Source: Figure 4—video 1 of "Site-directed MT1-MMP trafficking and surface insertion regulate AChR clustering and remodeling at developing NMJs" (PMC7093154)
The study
The authors culture embryonic Xenopus muscle cells on extracellular matrix proteins, without nerve. The cells form acetylcholine receptor (AChR) clusters on their lower surface, many with receptor-poor holes called perforations. The authors study the clusters, the matrix and transport along microtubules.

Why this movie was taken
It is the control (labelled "Control") for a companion movie of a cell with the microtubule-associated protein CLASP knocked down. The live cell expresses EB1-GFP, which binds growing microtubule plus ends, where it can appear as moving "comets". TIRF microscopy shows signal near the cell membrane in contact with the glass. One greyscale panel; the AChR label is not shown. The white box appears to be the laser-bleached region, placed over a perforated AChR cluster. The printed clock runs from -3.3 to 30.0 s, with negative times before bleaching. The methods give 3 s between frames, but the movie's interval is unconfirmed. No scale bar is visible.

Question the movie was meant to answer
How does EB1-GFP signal behave inside the box before and after bleaching, and where and how fast does any change occur?

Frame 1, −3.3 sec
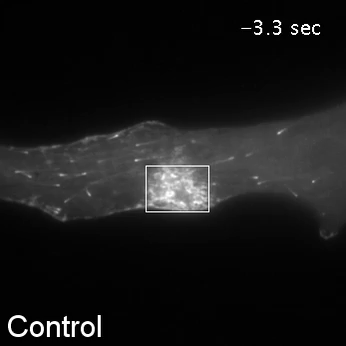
A cultured Xenopus muscle cell, without nerve, is organising a postsynaptic-like patch on its lower surface, and EB1-GFP shows where its microtubules meet that membrane. Microtubules grow by adding tubulin at their plus ends. In other cells, EB1 binds each new tip for seconds or less and then returns to the cytosol, so a comet is a travelling zone of rapid exchange. CLASP, known elsewhere to anchor plus ends at the cortex, is the link the companion movie removes.

Before bleaching, microtubules are apparently growing through much of the cell: scattered comets with bright heads and fading tails lie mostly along its long axis, over a diffuse haze that is probably soluble EB1. At the presumed AChR cluster, EB1 is far denser, forming a mesh of spots, short strands and ring-like outlines that extends faintly beyond the box. The rings might border perforations, but the AChR label is not shown to confirm this.

This enrichment could be crowded growing tips, EB1 along captured microtubules, or EB1 held by cortical proteins. Bleaching tests how fast it is renewed: cytosolic exchange should refill the same pattern in place, arriving microtubules should bring new comets inward, and stably bound EB1 should leave the patch dark.

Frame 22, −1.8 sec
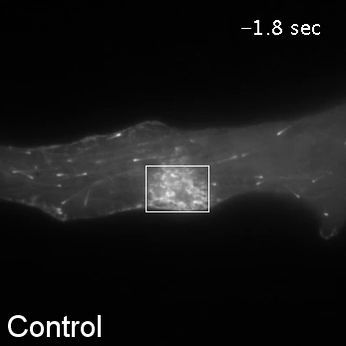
Microtubules keep growing outside the cluster, in both directions along the cell. Comets beside the cluster move a short way outward on either side, one follows the cell margin, and another on one side grows back toward the cluster, so the array probably has mixed polarity.

Individual tips differ. Next to the cluster, one comet loses its bright head and leaves only a faint streak. This probably means a pause or a switch to shrinkage, because EB1 in other cells is lost as growth falters, though the tip could also have left the thin TIRF layer. Farther along the cell, another comet swings within about a second from one heading to another, briefly looking forked, then lengthens toward the cell edge. The microtubule may have buckled or been deflected, or a second tip may have passed.

The cluster's EB1 loses about 13% of its brightness in 1.5 s, while the cytoplasm loses only 1–4%, and the mesh keeps its ring and main strands. Imaging light is probably bleaching EB1 held at the membrane faster than exchange renews it, which would mean that renewal takes more than an instant; a small change in depth could also contribute. The stable pattern argues against free-running comets alone.

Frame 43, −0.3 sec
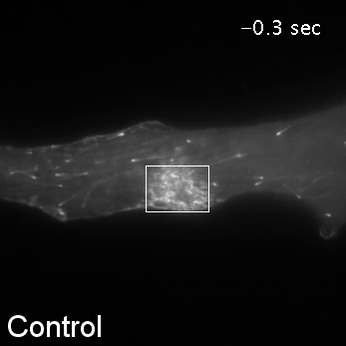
Just before bleaching, microtubules are growing at and around the cluster while the EB1 framework within it stays nearly fixed. On the fringe beside the box, a faint comet brightens sharply and shifts slightly along the cell. Nearer the box, a compact spot appears and stays almost in place. These tips have probably gained EB1 as growth sped up or resumed, or have descended into the TIRF layer; a nearly stationary spot could be a tip growing toward the membrane.

Free comets continue outward along the cell and its margin. On one side of the cluster, an outgoing comet and an incoming one approach head-on and merge into a single bright spot by −0.3 s. The simplest reading is overlap of two growing tips, so antiparallel microtubules lie side by side there.

Within the cluster, the spots and strands keep almost the same arrangement. The brightest ring dims only in step with the rest of the mesh, although its outline opens and closes slightly. The selective dimming slows, to about 6% over this 1.5 s, as if bleaching by the imaging light and EB1 exchange are approaching a balance. This patterned, fairly steady patch is the pre-bleach baseline.

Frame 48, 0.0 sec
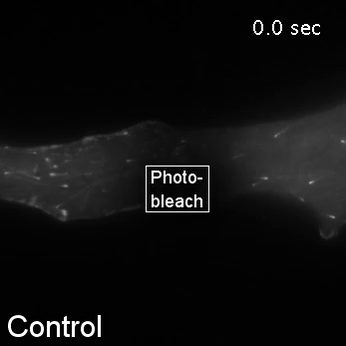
Bleaching has switched off most EB1-GFP fluorescence around the cluster. It should leave the EB1 itself and the microtubules in place, so this is loss of label, not disassembly. The caption covers the mesh, but the gaps between its letters are dark.

Darkening spreads well past the box, across the cell's full width, and fades gradually along its length, while distant haze and comets stay much brighter. Soluble EB1 probably diffused through the laser during the pulse and spread as a bleached pool, though stray laser light could add to this.

Comets near the box dim too, and the compact spot beside it vanishes. Rapid exchange of tip-bound EB1 with bleached molecules would do this, as would direct exposure. Several dimmed comets still advance, including those beside the cluster and along the margin, so microtubule growth apparently survives the pulse. Refilling must therefore begin from a locally depleted cytosol, and recovery may partly reflect diffusion from farther away.

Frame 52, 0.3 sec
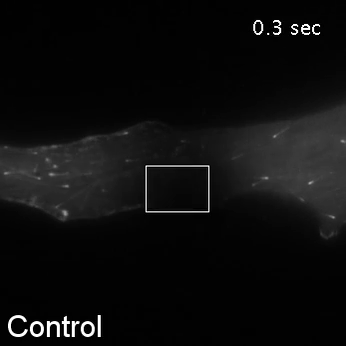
The cluster's EB1 has lost nearly all its visible label: with the caption gone, the box is almost uniformly dark, with no ring, strand or spot standing out. The pulse therefore reached the mesh itself as well as the soluble pool, and bound EB1 has not been visibly replaced within 0.3 s.

Outside the box, fluorescent EB1 is probably starting to return. The haze above and beside the cluster is slightly brighter, and faint spots on the fringe are a little clearer, as is one near the cell margin. Such a quick, broad change fits soluble EB1 diffusing in from unbleached cytoplasm and some of it binding existing sites. Microtubule growth would be too slow to carry signal that far in this time. The rise is small, so it needs later frames to confirm it.

Nearby comets barely move, as expected over so short a time, and give no sign that the array has been disrupted. None has entered the box.

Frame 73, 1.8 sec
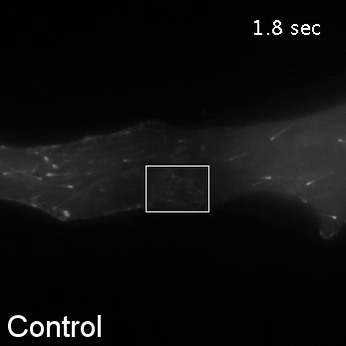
The cluster is regaining fluorescent EB1 in place, within two seconds of bleaching. A weak haze returns first. It is strongest on the side facing the cell's interior and weakest along the nearby cell edge, although the mesh was equally bright on both before bleaching, so soluble EB1 is probably diffusing in from the open cytoplasm. By 1.5 s faint spots and strands stand out from it, and by 1.8 s they form a sparse mesh around darker gaps, though compression may hide the weakest early signal.

The mesh itself emerges at several separated sites at once, including the interior, with no comet crossing into the box. Arriving microtubules therefore cannot explain it. Bleached EB1 is probably leaving persistent binding sites and being replaced from the cytosol, although what forms those sites remains unknown. The signal is still only about a sixth of baseline, so a slower-exchanging fraction remains possible.

Outside, a fringe comet above the box brightens again, as rapid tip exchange predicts. The two comets that met beside the cluster now lie apart as the dim ends of a lengthening streak, so they probably grew past each other, while the comet along the margin fades to a streak.

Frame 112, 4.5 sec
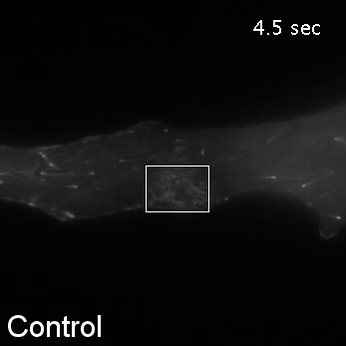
The cluster is rapidly rebuilding its EB1-GFP pattern from within. The mesh strengthens across the box by about 3 s and keeps brightening to 4.5 s, from about a sixth to nearly a third of its pre-bleach level, resolving into spots and branching strands around persistent dark gaps. The nearby cytoplasm brightens far less, so diffusion alone cannot explain the contrast: incoming EB1 is being retained at local sites. Distant cytoplasm meanwhile dims by about 6–13%, faster than before bleaching, as expected if its labelled EB1 is spreading into the depleted zone.

This recovery is slow for single-tip exchange: in HeLa cells, EB1 at growing ends is renewed with a half-life near 0.24 s (PMC4791250). The delay probably reflects the depleted soluble pool and rebinding among dense sites, though longer binding is possible. The sites could be captured microtubules, crowded tips or cortical proteins, and growth from tips already inside could add some signal.

Outside, the compact spot beside the cluster sharpens into a short comet and edges toward the box, while another comet continues away. Neither enters, so the widespread refilling still does not depend on visible arrivals. Spots brighten at both cell margins, probably as tips regain EB1 or approach the membrane.

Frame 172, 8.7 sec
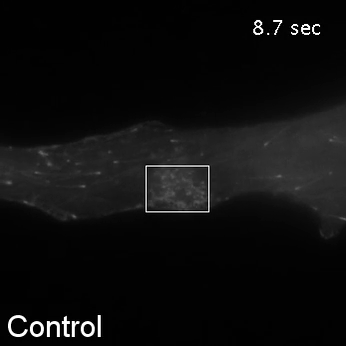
The cluster keeps replacing bleached EB1 at the sites it held before, and by 8.7 s it again clearly outshines the nearby cytoplasm. Brightening continues throughout the box, interior included, while the strand nearest one side and a central dark gap persist from 4.5 s. Individual spots and ring-like outlines still change, so a lasting framework seems to carry shifting EB1 occupancy. Faint patches of the mesh beyond the box also strengthen, as expected if soluble label is reaching the whole enriched area.

Microtubule delivery now looks even less likely. Two comets are growing toward the cluster along the cell's axis, but at their current pace they would need roughly half a minute or more to reach it. The short comet that had been edging toward the box fades before entering, probably pausing or leaving the TIRF layer.

Such local replacement fits EB1 exchanging on captured microtubules, with binding to cortical proteins still possible. The continuing rise means final recovery cannot yet be judged.

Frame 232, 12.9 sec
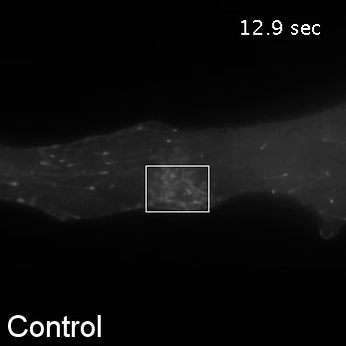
The cluster is still exchanging bleached EB1 for fluorescent EB1, but more slowly. The mesh gains less than a tenth in brightness here, after more than a quarter in the previous four seconds, and the central dark gap persists. Slowing could mean that exchange is nearing completion, that soluble label is limiting, or that a slower fraction remains. The far cytoplasm now loses only about 4%, no more than imaging alone cost before bleaching, so the large-scale redistribution of label is probably mostly over.

At the border of the central gap, one spot detaches from a bright strand near 9 s, peaks near 10 s and creeps slowly into the gap before fading near 13 s. Its slow travel suggests a microtubule tip growing out of the strand rather than a brief flicker of EB1 at a fixed site.

The two incoming comets advance but remain about half a minute away, still too late to explain the refilling. The short comet that had dimmed on the other approach relights near 9–11 s, a little closer to the box, then fades again without entering. Another comet brightens from about 9 s and drifts obliquely away from the cluster. The comet along the lower margin fades, so microtubule ends keep switching state individually.

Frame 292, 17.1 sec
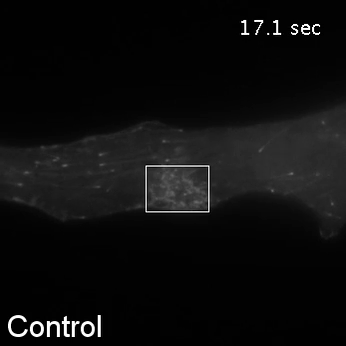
The cluster's EB1 recovery has nearly levelled off, with bleached and fluorescent molecules probably close to a local balance. The mesh gains little overall brightness from 12.9 to 17.1 s, but its signal keeps rearranging: some thick spots fade while finer branching strands show up, and the main dark gaps persist. A plateau with this turnover fits EB1 cycling on and off lasting sites. It cannot yet exclude a slow-exchanging fraction, because the bleach and continued imaging also reduce the total fluorescent pool.

Microtubules outside keep growing independently of this. Above the box, one comet grows along the cell while a neighbour at the margin grows the opposite way, supporting mixed polarity. From about 14 s a tip appears just above the box and drifts along its edge rather than inward. It starts almost where a compact spot sat before bleaching and where another showed for about a second near 6 s, so tips may repeatedly start or surface at this place. Another spot beside the box lights up for about two seconds without moving, then dims to a faint remnant, perhaps a pausing tip or a brief contact with the membrane. The two incoming comets dim but advance, still roughly 20–30 s away, so recovery has largely happened before either could arrive.

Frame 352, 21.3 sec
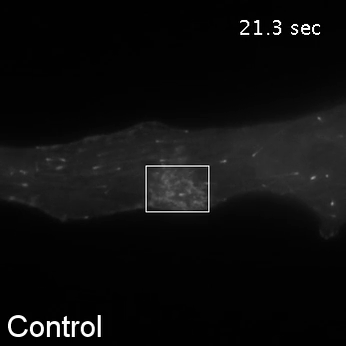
The cluster's EB1 stays near its plateau, with labelled molecules still shifting between sites. The mesh gains little overall brightness, and its strands change in detail while the broad framework persists.

One growing microtubule tip is now probably visible inside the patch. A faint spot at the border of the central gap, where the earlier slow spot had faded, brightens from about 17.7 s, becomes the brightest feature there by 19.2 s, then lengthens and moves into the gap at about two-thirds of the pace of the comet just above the box. Its place inside the bleached area, with no visible approach from outside, suggests a resident tip loading fluorescent EB1 as growth resumes, though descent into the TIRF layer is possible. At least some of the cluster's EB1 therefore probably sits on growing ends.

Just inside one edge of the box, another spot lights up near 19 s and fades by about 22 s, shifting slightly outward if at all, so it brings nothing in. Nearby, the spot that had paused beside the box brightens again at 17.7 s in the same place and then grows away, as expected of a microtubule resuming growth. The two incoming comets remain distant and faint.

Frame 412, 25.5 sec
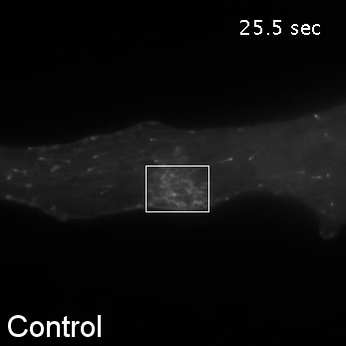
The resident tip inside the cluster crosses the central gap and then slows sharply, which strengthens the case that part of the patch's EB1 sits on microtubule ends. From 21.3 to about 24 s it runs roughly one and a half times as fast as the comet just above the box, so growth has probably resumed fully. By about 24.5 s it reaches the dense patch that held the bright ring before bleaching, and from there it barely advances. It stays bright as it slows, so its end still binds EB1. Growth may be hindered by a capture site or crowded strands, or the tip may have turned steeply within the TIRF layer.

The remaining mesh does not travel with it. Its overall brightness stays near the plateau around the main dark gaps. Most of the cluster's EB1 therefore still appears to cycle at lasting sites, whether on captured microtubules or cortical proteins.

The spot at the box edge leaves only a faint streak, with no advance inward. One of the two incoming comets stalls and vanishes near 23 s, well short of the cluster, probably as its microtubule stops growing, while neighbouring comets continue in both directions.

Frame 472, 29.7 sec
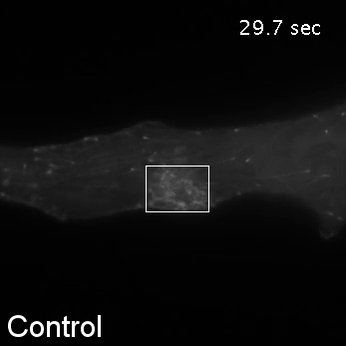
The cluster ends the recording with its EB1 still near the recovery plateau while one microtubule tip inside it stops being labelled. The resident tip stays nearly stalled beside the dense patch it reached, advancing at only about a third of the pace of the comet above the box, then loses its distinct spot near 28 s. It has probably stopped growing or begun shrinking, though it could have left the TIRF layer. The mesh remains after the spot is lost, with its main dark gaps in place. One patch near the lower edge brightens from about 26.5 s to become the brightest part of the mesh by 28.8 s, perhaps another tip loading EB1 or reaching the membrane. Lasting sites with rapid EB1 turnover, not the single tip, therefore account for most of the recovered signal.

Outside, a spot beside the cluster brightens and moves slowly away, while a comet on the other side fades to a thin streak and another advances obliquely toward the box without reaching it. The remaining incoming comet has slowed and is still far short.

Overall, this control cell refilled its EB1 pattern in place within seconds, mostly by local exchange. Whether recovery is complete needs bleach-corrected intensities, and CLASP's part needs the knockdown movie.

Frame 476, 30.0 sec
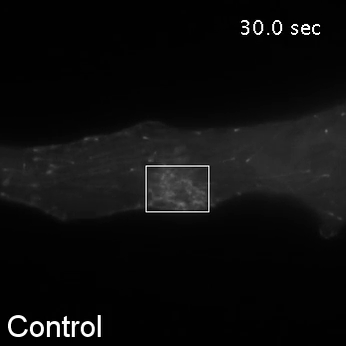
The cluster's EB1 did not visibly change over this last 0.3 s: the mesh stays near its plateau, with the same main strands, dark gaps and bright patch near the lower edge. So short a step leaves no room for remodelling of the framework, and the resident tip is still not distinguishable from the mesh, so its fate remains open.

Outside, the comets beside the cluster and along the margin shift very little, as expected for microtubule growth over so short a time, and none enters the box. EB1 exchange at lasting sites therefore remains the best explanation for the refilling, although without the AChR label this movie cannot show whether those sites border perforations.

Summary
A cultured Xenopus muscle cell, without nerve, concentrates EB1 in a membrane-near mesh at its presumed AChR cluster, while microtubules grow elsewhere in both directions along the cell. Before bleaching (−3.3 to −0.3 s) the mesh keeps its pattern, including a bright ring, but loses about 18% of its brightness while the cytoplasm loses only about 3–5%. Bleaching at 0.0 s removes nearly all label from the mesh and much from the surrounding cytoplasm, while comets outside keep advancing.

A weak haze returns first, from the cell's interior side, and by 1.5–1.8 s the mesh reappears at separate sites, including the interior. It brightens quickly until about 8.7 s, more slowly to 12.9 s, and nearly levels off by 17.1 s, as distant cytoplasm gives up label. One tip inside the patch stands out from about 17.7 s, crosses the central gap, stalls near 24.5 s and is lost near 28 s, while the mesh persists to 30.0 s. EB1 probably diffuses in and exchanges at lasting sites, which could be captured microtubules, crowded tips or cortical proteins.

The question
EB1-GFP in the box is a dense, patterned mesh before bleaching (−3.3 to −0.3 s), is almost absent at 0.3 s, and then refills in place. The early haze is graded from the open cytoplasm toward the cell edge, but the mesh appears across the interior together, by 1.5–1.8 s. Half of the final gain is reached by about 3.3 s and 90% by about 10 s. Nearby cytoplasm refills on a similar timescale, so supply of soluble EB1 probably limits the rate. Incoming comets were too distant to supply this.

At 30.0 s the mesh is at about 43% of its −0.3 s brightness, but the pulse removed nearly half of the cell's fluorescence. Relative to adjacent cytoplasm the patch regains about 85–100% of its −0.3 s contrast, so a large immobile fraction is unlikely and a small one unresolved. These times follow the printed clock. With 3 s frames a typical comet would need about nine minutes, not fifty seconds, to cover the box's length, which seems slow, but there is no scale bar to settle it. The CLASP-depleted companion cell also refills in place, with a fitted half-time near 4.2 s against 3.2 s after the first post-bleach frame here; one cell each cannot assign that difference to CLASP.

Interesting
1. The EB1 framework outlasts its labelled molecules: the recovered pattern closely matches the original, with the central gap, several strands and the site of the bright ring all returning. Fairly sure. Lasting binding sites probably set the pattern. Imaging EB1, tubulin and AChR together, with single-molecule tracking, would test this; nocodazole would show whether the sites need microtubules.

2. One tip lights up inside the cluster, where a slow spot had already crept out at 9–13 s, then crosses the gap and stalls, still bright, beside the ring site. It could be a microtubule held at a capture site, or one blocked or turning out of the TIRF layer. Moderately sure it was a growing tip, less sure why it stopped. A microtubule-lattice label with alternating TIRF and deeper imaging would separate these.

3. A faint EB1 patch just outside the box also recovers above the nearby cytoplasm, and spots light up at nearly the same place beside it before bleaching, near 6 s and from 14 s. It could be an outlying part of the cluster or a separate capture or start site. Low confidence in either; AChR co-imaging and bleaching that patch alone would test them.

